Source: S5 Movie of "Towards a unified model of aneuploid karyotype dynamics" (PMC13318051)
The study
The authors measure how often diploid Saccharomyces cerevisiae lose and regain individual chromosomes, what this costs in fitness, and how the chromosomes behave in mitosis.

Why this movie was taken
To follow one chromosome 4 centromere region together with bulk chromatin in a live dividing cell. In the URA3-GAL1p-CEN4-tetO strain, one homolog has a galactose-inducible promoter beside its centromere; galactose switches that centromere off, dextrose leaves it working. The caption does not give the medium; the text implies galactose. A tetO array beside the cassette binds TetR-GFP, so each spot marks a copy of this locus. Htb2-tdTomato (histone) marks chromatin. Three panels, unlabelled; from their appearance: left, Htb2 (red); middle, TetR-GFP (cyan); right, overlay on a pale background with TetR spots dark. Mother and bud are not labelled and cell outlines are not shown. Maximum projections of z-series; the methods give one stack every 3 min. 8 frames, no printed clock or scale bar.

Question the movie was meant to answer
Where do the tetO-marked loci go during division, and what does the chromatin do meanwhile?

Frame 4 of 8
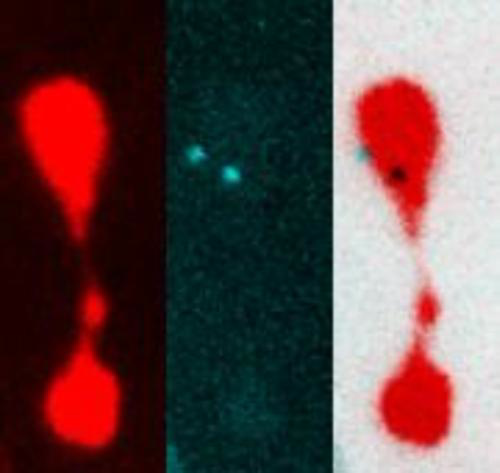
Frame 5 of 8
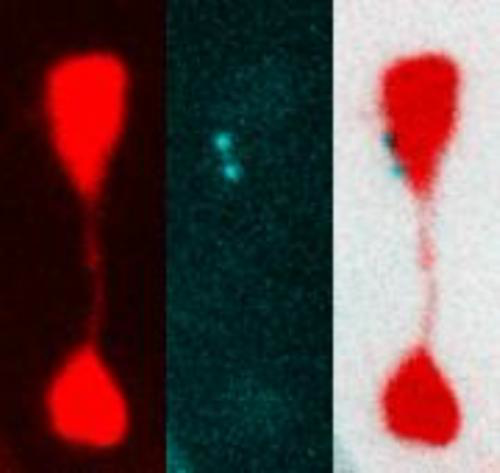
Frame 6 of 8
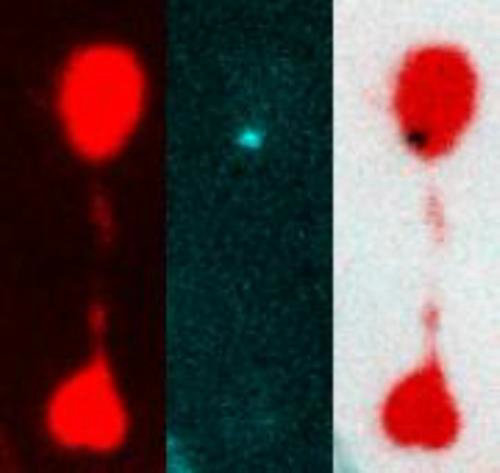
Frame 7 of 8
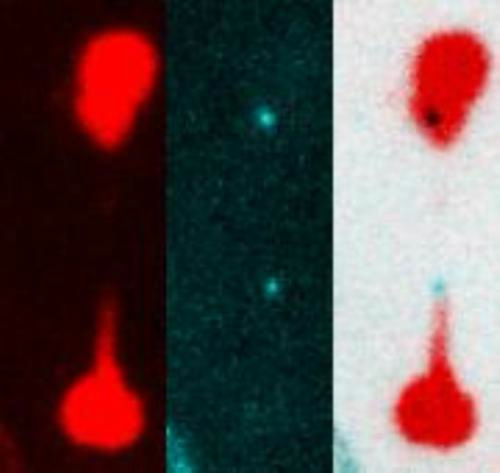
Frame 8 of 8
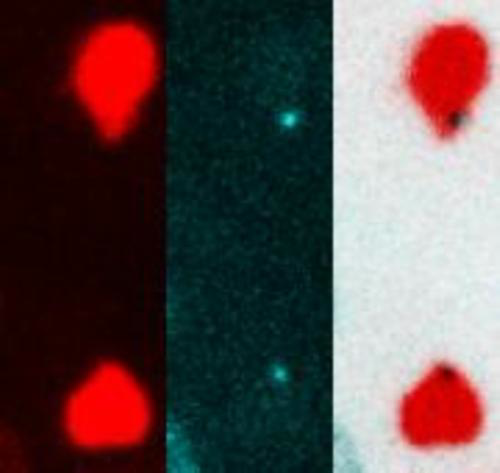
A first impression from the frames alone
A centromere region segregates last, behind a retracting chromatin tail. Seen: in one interval a TetR-GFP spot goes from the larger lobe's base to the tip of an Htb2 tail on the other lobe, covering about a third of the distance between outer chromatin ends. It then moves a shorter distance as the tail shortens, and ends just inside the lobe's inward apex. The chromatin lies ahead of the locus and none is detected behind it. Known: a working centromere normally leads its arms toward the pole. Inference: the chromatid may be rescued arms-first, by condensin-type recoil or by entanglement with chromatin already in the receiving half. The fast-then-slower movement fits a relaxing stretched fiber, but two steps cannot establish kinetics. Recoil also needs an anchor in the receiving half, and an arm without a working centromere has no obvious one. Late capture by a leaky centromere remains a serious alternative, with the tail belonging to other chromosomes.

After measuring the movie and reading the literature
A late chromosome copy follows a shrinking DNA bridge
In one dividing yeast cell, a copy of a chromosome site whose centromere was probably switched off jumps late into the other half at the tip of a shrinking chromatin strand, an event the authors already show and explain as a link to a chromosome that had gone ahead.

What cannot be tested comes first. This cell carries no chromosome 4 arm tag, spindle or kinetochore marker, and no perturbation was made, so the force behind the movement is inferred.

When a yeast centromere is switched off, its chromosome should stay in the mother cell. Here, in one cell, one of two tagged sister sites crosses late. Both lie in the larger chromatin lobe through frame 6, merged into one focus whose flux is close to the sum of the later pair (60.8k against 54.6k). In frame 7 one spot is 151 px away at the tip of a protrusion from the other lobe, 35% of the distance between chromatin ends. In frame 8 it has moved 87 px more and sits just inside the inward apex, while the tail tip withdraws 59 px.

The bridge exists before the site crosses. In the crossing interval its signal falls from 89k to 15k in the upper gap and rises from 75k to 101k in the lower. This fits chromatin being drawn into the receiving half, centromere region last.

Several measurements weaken that reading. A faint remnant remains behind the spot in frame 7. Only a third of the lost upper signal reappears in the lower gap. The protrusion had already withdrawn once, between frames 4 and 5, with no spot crossing. Ending at the inward apex is no proof of towing, since the uncrossed sister sits similarly in its lobe. The end point does speak against a centromere captured and carried to a pole, as does the speed: late GAL-CEN3 movement elsewhere was 0.29 um/min, ending near the pole, against roughly 1 um/min or more here. Late capture is not excluded.

The source paper already shows and explains the event. Fig 8B prints every frame, with arrowheads at the tail tip and apex. The text describes late translocation, bridge resolution and linkage to a chromosome already in the bud, and reports no detectable Nuf2 on such loci, though the S9 image was unavailable. Linkage supplies the anchor the first reader found missing.

What remains new is only a suggestion: recoil of stretched chromatin at the last moment. Condensin-dependent recoil is known in yeast anaphase, but two three-minute steps cannot separate it from force through a linked chromosome, severing or capture. None of five other movies repeats the event, and only S6 among them could have. The observation stands; its novelty is low.

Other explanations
1. Late capture by a leaky GAL-CEN, about 0.15. For: GAL-CEN3 sisters move late to a pole, and CEN3 excision abolishes viability, which the authors of that paper read as residual centromere function. Against: that movement was 0.29 um/min, ending about 0.5 um from the pole; here about 1 um/min or more, ending at the inward apex. No pole is marked here, and the paper's Nuf2 test was in other cells. Not excluded.
2. Severing at cytokinesis, then snap-back, about 0.2, overlapping with the best explanation. For: the authors liken transient neck events to dicentric severing; a remnant is left behind. Against: no lasting fragment seen by frame 8. No cytokinesis marker, so untested.
3. Unrelated bridge chromatin, for example rDNA of chromosome 12, with the spot moving alongside, about 0.1. For: tail identity unknown; earlier protrusion withdrawal without a spot. Against: the spot sits at the tip in frame 7.
4. Artefact, under 0.02. Against: strong spot in two frames, balanced flux across the split, full z-stacks. The 11 px offset of spot from tail could include channel delay.

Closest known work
Nearest: PMC13318051 (source, opened): same cell, event and linkage explanation. Left over: the tail-tip position is drawn but not described in the passages read, and recoil is not proposed.
PMC4851351 (opened): GAL-CEN3 sisters lag near the neck and one moves late to a pole. Same kind of promoter-controlled centromere; differs in slow movement, end near the pole, haploid cells, credit to residual centromere function.
PMC2938479 (opened): condensin-dependent stretching and recoil of yeast chromosomes in anaphase. Same proposed force; differs because the working centromere leads.
PMC7886193 (opened): late acentric segregation in fly neuroblasts; a DNA tether may start separation but is not thought to drive transport. Different organism.
PMC8009378 (opened): breakage and repair of yeast dicentrics, severed by cell wall closure; no recoil movement in the passages returned.
Not open: PMC59714 (dicentric stretching) and PMC4318148 (cytokinesis breaks dicentrics), so prior reports of recoil there are unchecked.

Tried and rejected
Merged-pair test in frame 6: supports both copies in the larger lobe before crossing. Search for chromatin behind the spot: faint remnant found. Apex position as evidence for towing: rejected, because uncrossed loci sit there too (sister 0.18 deep; S6 non-crossing locus at depth 0.28 or less in 10 of 12 frames). Tail and spot moving together: seen in 1 of 2 protrusion withdrawals (frames 7-8 yes, 4-5 no). Mass transfer between lobes: untestable, saturated. Recoil kinetics: untestable, two intervals. Repeat search: 0 of 5 movies. One loop failed in a check and was redone in a check. Searches (titles and abstracts only) for recoil-driven centromere-last crossing found no direct match.

